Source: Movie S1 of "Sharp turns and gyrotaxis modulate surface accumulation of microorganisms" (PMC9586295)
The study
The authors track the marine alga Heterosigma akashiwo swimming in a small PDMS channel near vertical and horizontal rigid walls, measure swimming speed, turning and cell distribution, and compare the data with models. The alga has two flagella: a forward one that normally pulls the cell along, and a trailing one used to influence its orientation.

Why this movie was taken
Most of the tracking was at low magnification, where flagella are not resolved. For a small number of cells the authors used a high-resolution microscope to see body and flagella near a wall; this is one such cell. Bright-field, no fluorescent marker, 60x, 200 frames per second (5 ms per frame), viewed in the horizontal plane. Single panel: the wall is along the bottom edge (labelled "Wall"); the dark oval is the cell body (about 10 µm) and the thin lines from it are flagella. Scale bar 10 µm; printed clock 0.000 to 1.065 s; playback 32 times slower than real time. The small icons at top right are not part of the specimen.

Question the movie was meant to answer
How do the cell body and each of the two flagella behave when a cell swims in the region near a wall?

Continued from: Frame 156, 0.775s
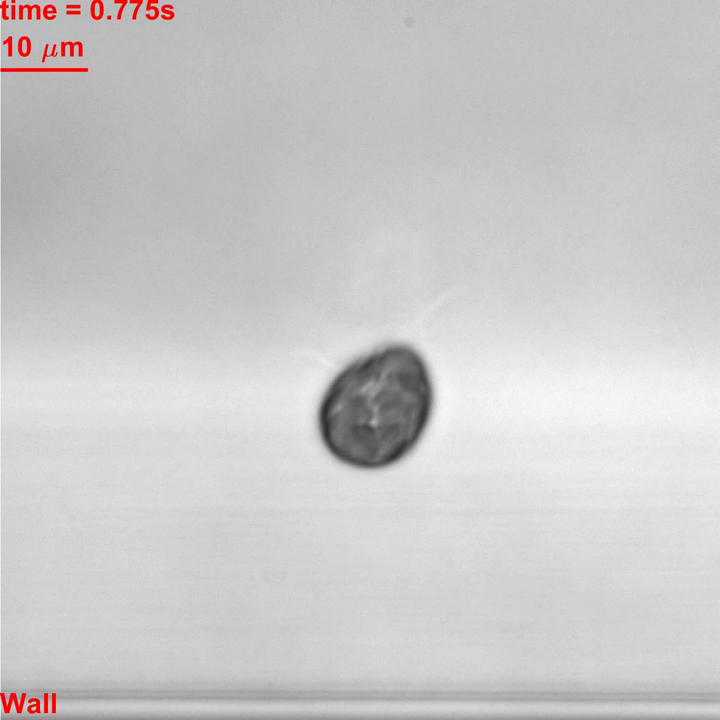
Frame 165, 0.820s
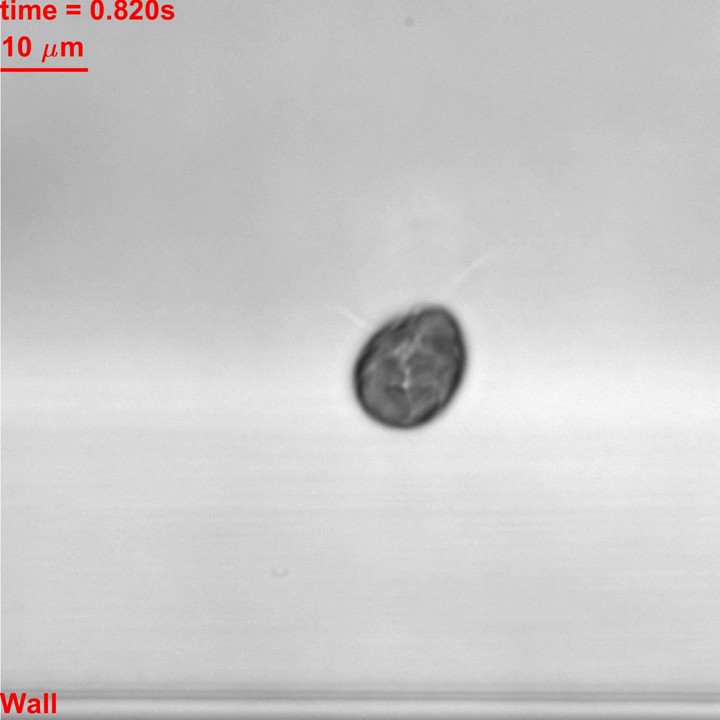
The cell holds a straight, steady cruise away from the wall, with its leading flagellum pulling beat after beat. The body advances about 6 µm in 45 ms, roughly 130 µm/s and within error of the last interval, widening its gap from about 25 to 30 µm. The leading flagellum's long arc at 0.800 s recurs at 0.820 s, and its short, near-body shape at 0.790 s recurs at 0.810 s. Between 0.800 and 0.810 s its visible segment moves outward as a new one appears near the base. This gives firmer evidence than the single earlier repeat that the outward-travelling pulling beat of the approach, about 45 per second, has been restored.

The trailing flagellum still projects from the indented flank, but tilts somewhat forward and becomes clearer and straighter by 0.820 s. It shows no regular wave, yet the body neither turns nor rolls noticeably. Its changing angle therefore has little immediate steering effect here, although part of it may lie out of focus.

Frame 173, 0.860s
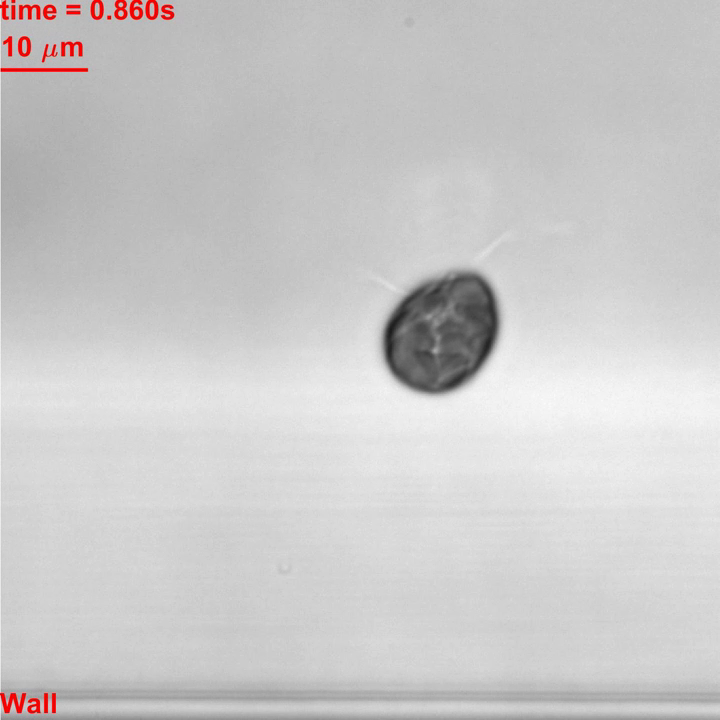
The cell keeps cruising away from the wall under its leading flagellum, with a stroke that looks fully recovered. The body advances about 5 µm in 40 ms, roughly 130 µm/s, and its gap from the wall widens from about 30 to 34 µm. Similar flagellar shapes recur 20–25 ms apart, again about 45 beats per second. From 0.855 to 0.860 s the outer segment moves farther from the body, to about 11–12 µm from the front. A beat several times faster, sampled every 5 ms, could repeat similarly, but the likeliest such rate would make outward waves appear to run inward, so this favours about 45 per second. Each beat then carries the cell about 3 µm, as early in the approach, so the wall encounter left no evident lasting loss of propulsion.

The trailing flagellum stays splayed from the indented flank without a resolved wave. The body axis turns by only about 3° and the chloroplast-like pattern holds steady, so it is neither strongly steering nor rolling the cell.

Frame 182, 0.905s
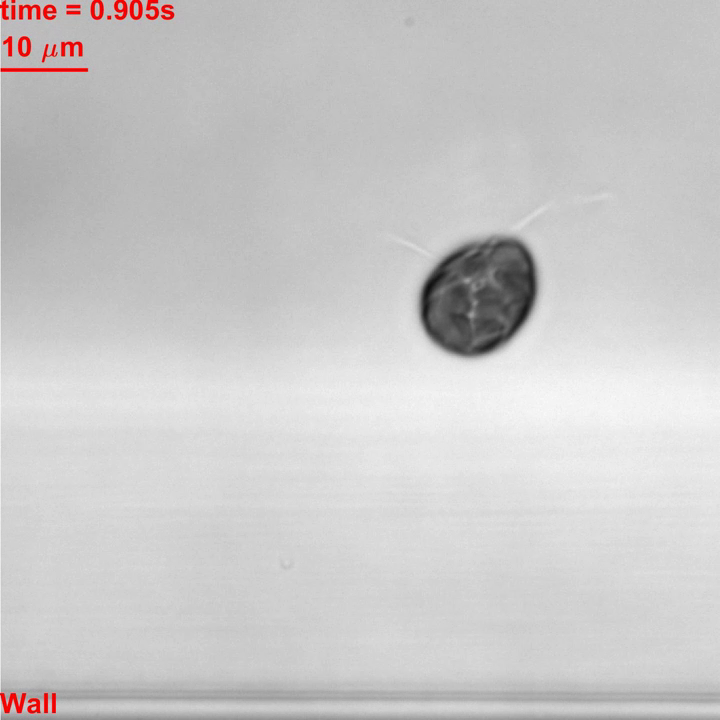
The cell keeps cruising away from the wall, its leading flagellum pulling as regularly as before. The body advances about 6 µm in 45 ms, roughly 130 µm/s, and its gap from the wall widens from about 34 to 38 µm. The flagellum's arrangement at 0.875 s is nearly matched at 0.900 s, and that at 0.880 s at 0.905 s, while its shapes 20 ms apart match less exactly, so the beat here is about 40–45 per second. Each beat still carries the cell about 3 µm. Between 0.870 and 0.880 s a new segment appears near the body while the outer one moves farther away, consistent with outward-travelling waves.

The trailing flagellum stays splayed from the indented flank, gently curved and somewhat clearer near the end, with no resolved wave. The chloroplast-like pattern holds, so there is little roll, but the axis turns about 4° and the path bends slightly with it, in the same sense as the turn at the wall. That suggests a weak torque persists in free swimming.

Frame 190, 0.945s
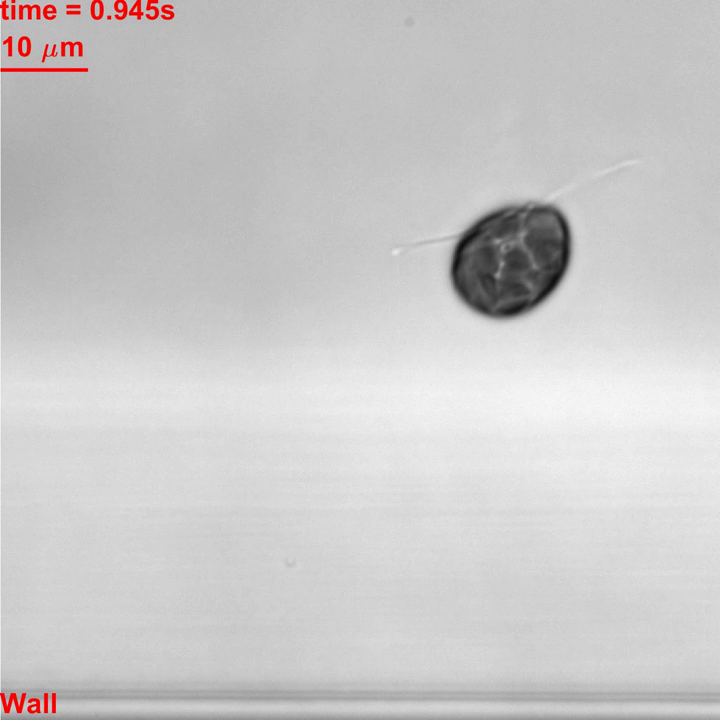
The cell's trailing flagellum now changes posture, while the leading flagellum continues to supply the cruise. After staying splayed from the flank for well over 100 ms, the trailing flagellum sweeps about 45° toward the rear. Its part near the body realigns first, the outer part still angling forward at 0.930 s, and by 0.940 s the whole visible length is nearly straight and slants rearward. This looks like a bend passing outward rather than a resolved repeating beat, and it brings the flagellum closer to the trailing posture seen on approach.

The body turns faster during the sweep: nearly 8° between 0.900 and 0.930 s, about 250° per second against less than 100° just before and after, in the same sense as the earlier turning. A rearward stroke on this flank should push the nose round in just that direction, so the sweep probably steers, although one event cannot separate it from variation in the leading beat. That beat stays near 40–45 per second. The body advances about 5.5 µm, still near 140 µm/s, so the sweep adds no detectable thrust. With the wall now about 42 µm away, wall contact cannot explain it; ordinary steering adjustment is likelier.

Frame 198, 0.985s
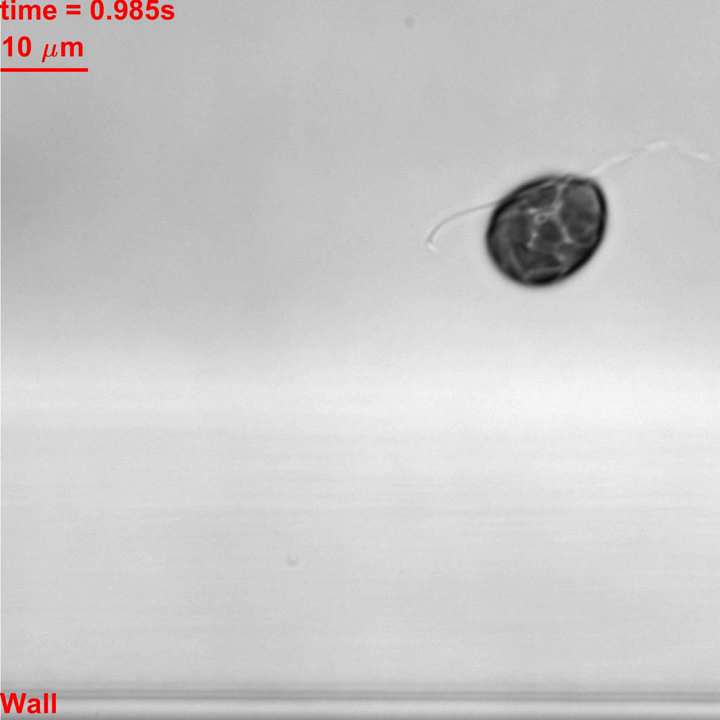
The cell keeps cruising away from the wall, its leading flagellum supplying the pull while the trailing one bends at its outer end. The body advances about 5.5 µm in 40 ms, still near 135 µm/s, and its gap from the wall reaches about 46 µm. The leading flagellum's downturned outer arc at 0.960 s returns in similar form at 0.985 s, within sampling of the usual beat of about 45 per second. Its visible reach grows to about 13 µm, probably because more of it lies in focus.

The trailing flagellum, nearly straight at 0.945 s, curves progressively from about 0.965 s into a terminal hook. This slow bend looks like postural adjustment rather than a propulsive wave, and the body axis turns by only about 4° as it forms, without a change in the chloroplast-like pattern. The similar hook this flagellum carried near the wall therefore need not indicate contact.

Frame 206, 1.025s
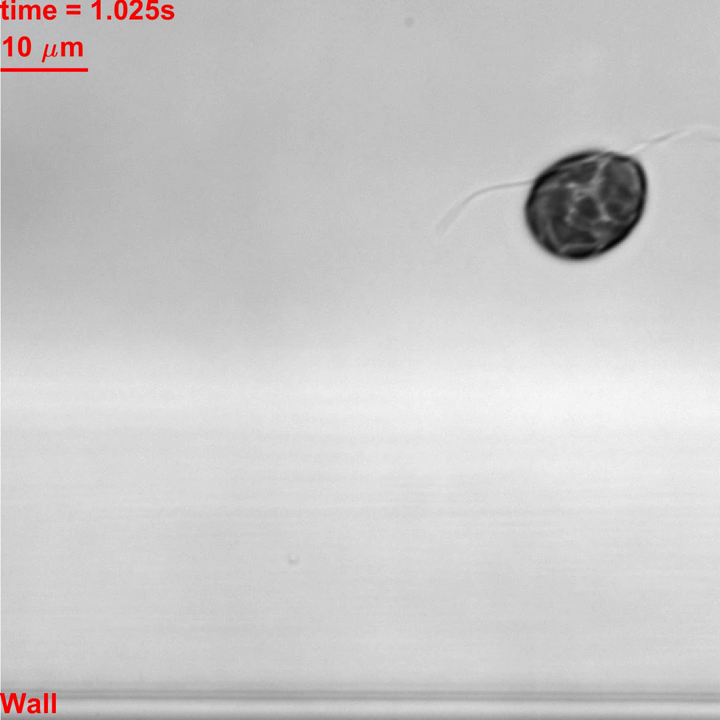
The cell still cruises away from the wall under its leading flagellum, while the trailing flagellum proves more active than I had judged. Its terminal hook shortens and nearly straightens out by 1.005 s. A new bend then appears near the body at 1.010 s and moves outward by about 3 µm over 15 ms, roughly 200 µm/s. My earlier reading of the hook as postural adjustment therefore now looks doubtful: it was more likely part of a slow or intermittent outward-travelling wave.

In a smooth flagellum such a wave should push, so at the rear it could add some thrust, but the body advances about 5.5 µm, still near 135 µm/s, so its contribution is too small to detect. The axis turns only about 4°, though the path continues to curve in the same sense as before. The leading flagellum keeps its beat of about 45 per second. The gap from the wall reaches about 49 µm, making these movements part of free swimming.

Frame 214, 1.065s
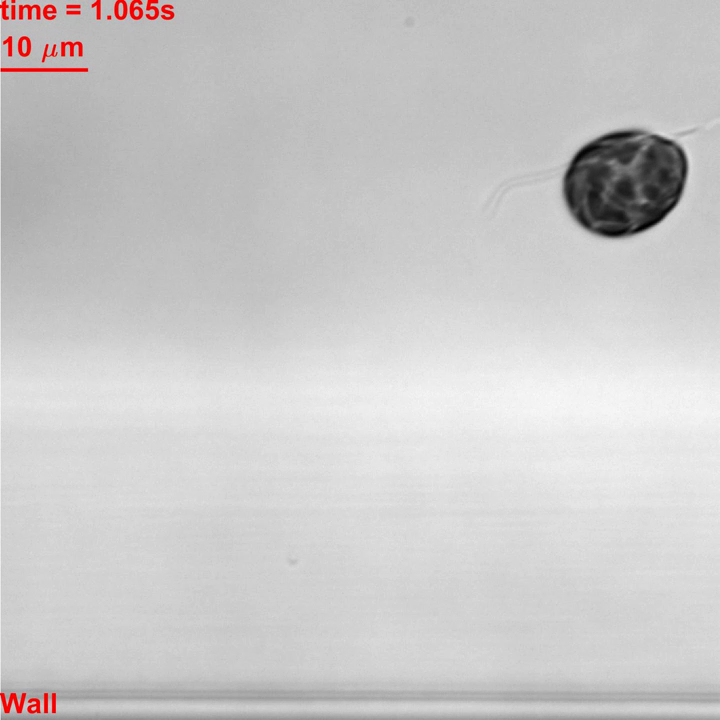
The cell ends the sequence still cruising away from the wall, pulled by its leading flagellum at about 45 beats per second. The body advances about 5 µm, near 125 µm/s, and its gap from the wall reaches about 52 µm. Its axis turns another 8° in the same sense, and its path has curved from steeply outward toward parallel with the wall.

The trailing flagellum straightens by 1.040 s and bends again by 1.065 s. With the earlier hooks near 0.985 and 1.025 s, this suggests a slower cycle of about 40 ms, although outward travel is not clear this time. As it fades, it appears as two parallel lines, probably one filament leaving focus, as at the start.

Across the encounter, the cell was already turning slowly in one sense before it reached the wall; the turn sped up sharply as the leading flagellum came within 1–2 µm and folded, without visible body contact, and weakened again in free swimming. This favours a wall-triggered change in the leading flagellum's action added to a built-in turning bias. The trigger itself, and the share of torque from the splayed trailing flagellum, remain unresolved.

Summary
*Heterosigma* swims by beating its leading flagellum, which pulls the body; without inertia, any change in thrust or torque changes motion at once. From 0.000 to 0.260 s the cell approached on a curved path, speeding up from about 140 to 180 µm/s while outward-travelling bends repeated at a constant 45 or so per second, and its axis turned about 40°, from oblique to nearly facing the wall. As the visible flagellar tip came within 1–2 µm of the wall, the leading flagellum folded (0.260–0.275 s) and the cell nearly stopped (about 0.280 s), its body still 10–11 µm away. The flagellum then lay sideways, toward the side the cell turned to. The body crept to about 7 µm (0.395 s), backed off until about 0.530 s, and kept rotating to about 0.730 s, while the trailing flagellum, in view from 0.430 s, was held splayed at roughly right angles. From 0.775 s the cell cruised outward at about 125–140 µm/s with the leading beat restored, reaching about 52 µm by 1.065 s. The trailing flagellum stayed splayed until about 0.905 s, swept rearward by 0.945 s, then bent repeatedly. Flagellar contact or close-range interaction probably triggered the turn, followed by active torque.

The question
The movie answers much of this for one cell. The body cruises in, halts, turns, retreats and leaves without visible body contact (0.260–0.775 s). The leading flagellum pulls up to the wall (0.260 s), folds and draws back from it (0.275 s), lies toward the turn side, probably still beating (0.295–0.395 s), is lost from view, reappears faintly leaning toward the turn side (from about 0.640 s), and is clearly pulling outward again by 0.775 s. Its stroke between 0.400 and 0.635 s is unseen, and tip contact is possible but unresolved. The trailing flagellum points rearward on approach (to 0.085 s), is then lost, and reappears at 0.430 s. From there its base can be followed to the end, which identifies the hooked filament near the wall as the trailing flagellum: splayed, without a regular beat, through most of the turn. In *Phytophthora* zoospores, too, the rear flagellum stops while the front one changes its stroke to turn the cell (PMC9068220). Whether the wall caused the splaying is unknown, because the change was not seen, and how much torque it gave is not measured. One cell cannot establish typical behaviour.

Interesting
First, the cell turned almost continuously in one sense: about 40° on approach, 220° during the encounter and 30° while leaving, so it took the long way round to its exit heading. The approach turn was no faster near the wall than far from it. An off-centre leading flagellum could give a built-in turning bias that the wall encounter amplified. Confidence is good for the turning, moderate for the cause; three-dimensional tracking of cells hitting from both sides would test it.

Second, the leading flagellum drew back from the wall as it folded, leaving about 5 µm of clear water, and turning then outlasted the halt by over 0.4 s. Simple squeezing against the wall predicts neither, so this could be a triggered programme, perhaps calcium-dependent. Confidence is moderate for an active response, low for calcium. Touching single flagella with a micropipette, with and without calcium entry, would test it.

Third, far from the wall, the trailing flagellum's rearward sweep (0.905–0.945 s) coincided with a brief rise in turning to about 250° per second, without a change in speed, and it later bent about every 40 ms, near half the leading rate. It may steer with single strokes and carry its own slow wave. Confidence is low, given one sweep and few cycles. Recording at 1,000 frames per second or more, with both flagella traced, would test it.

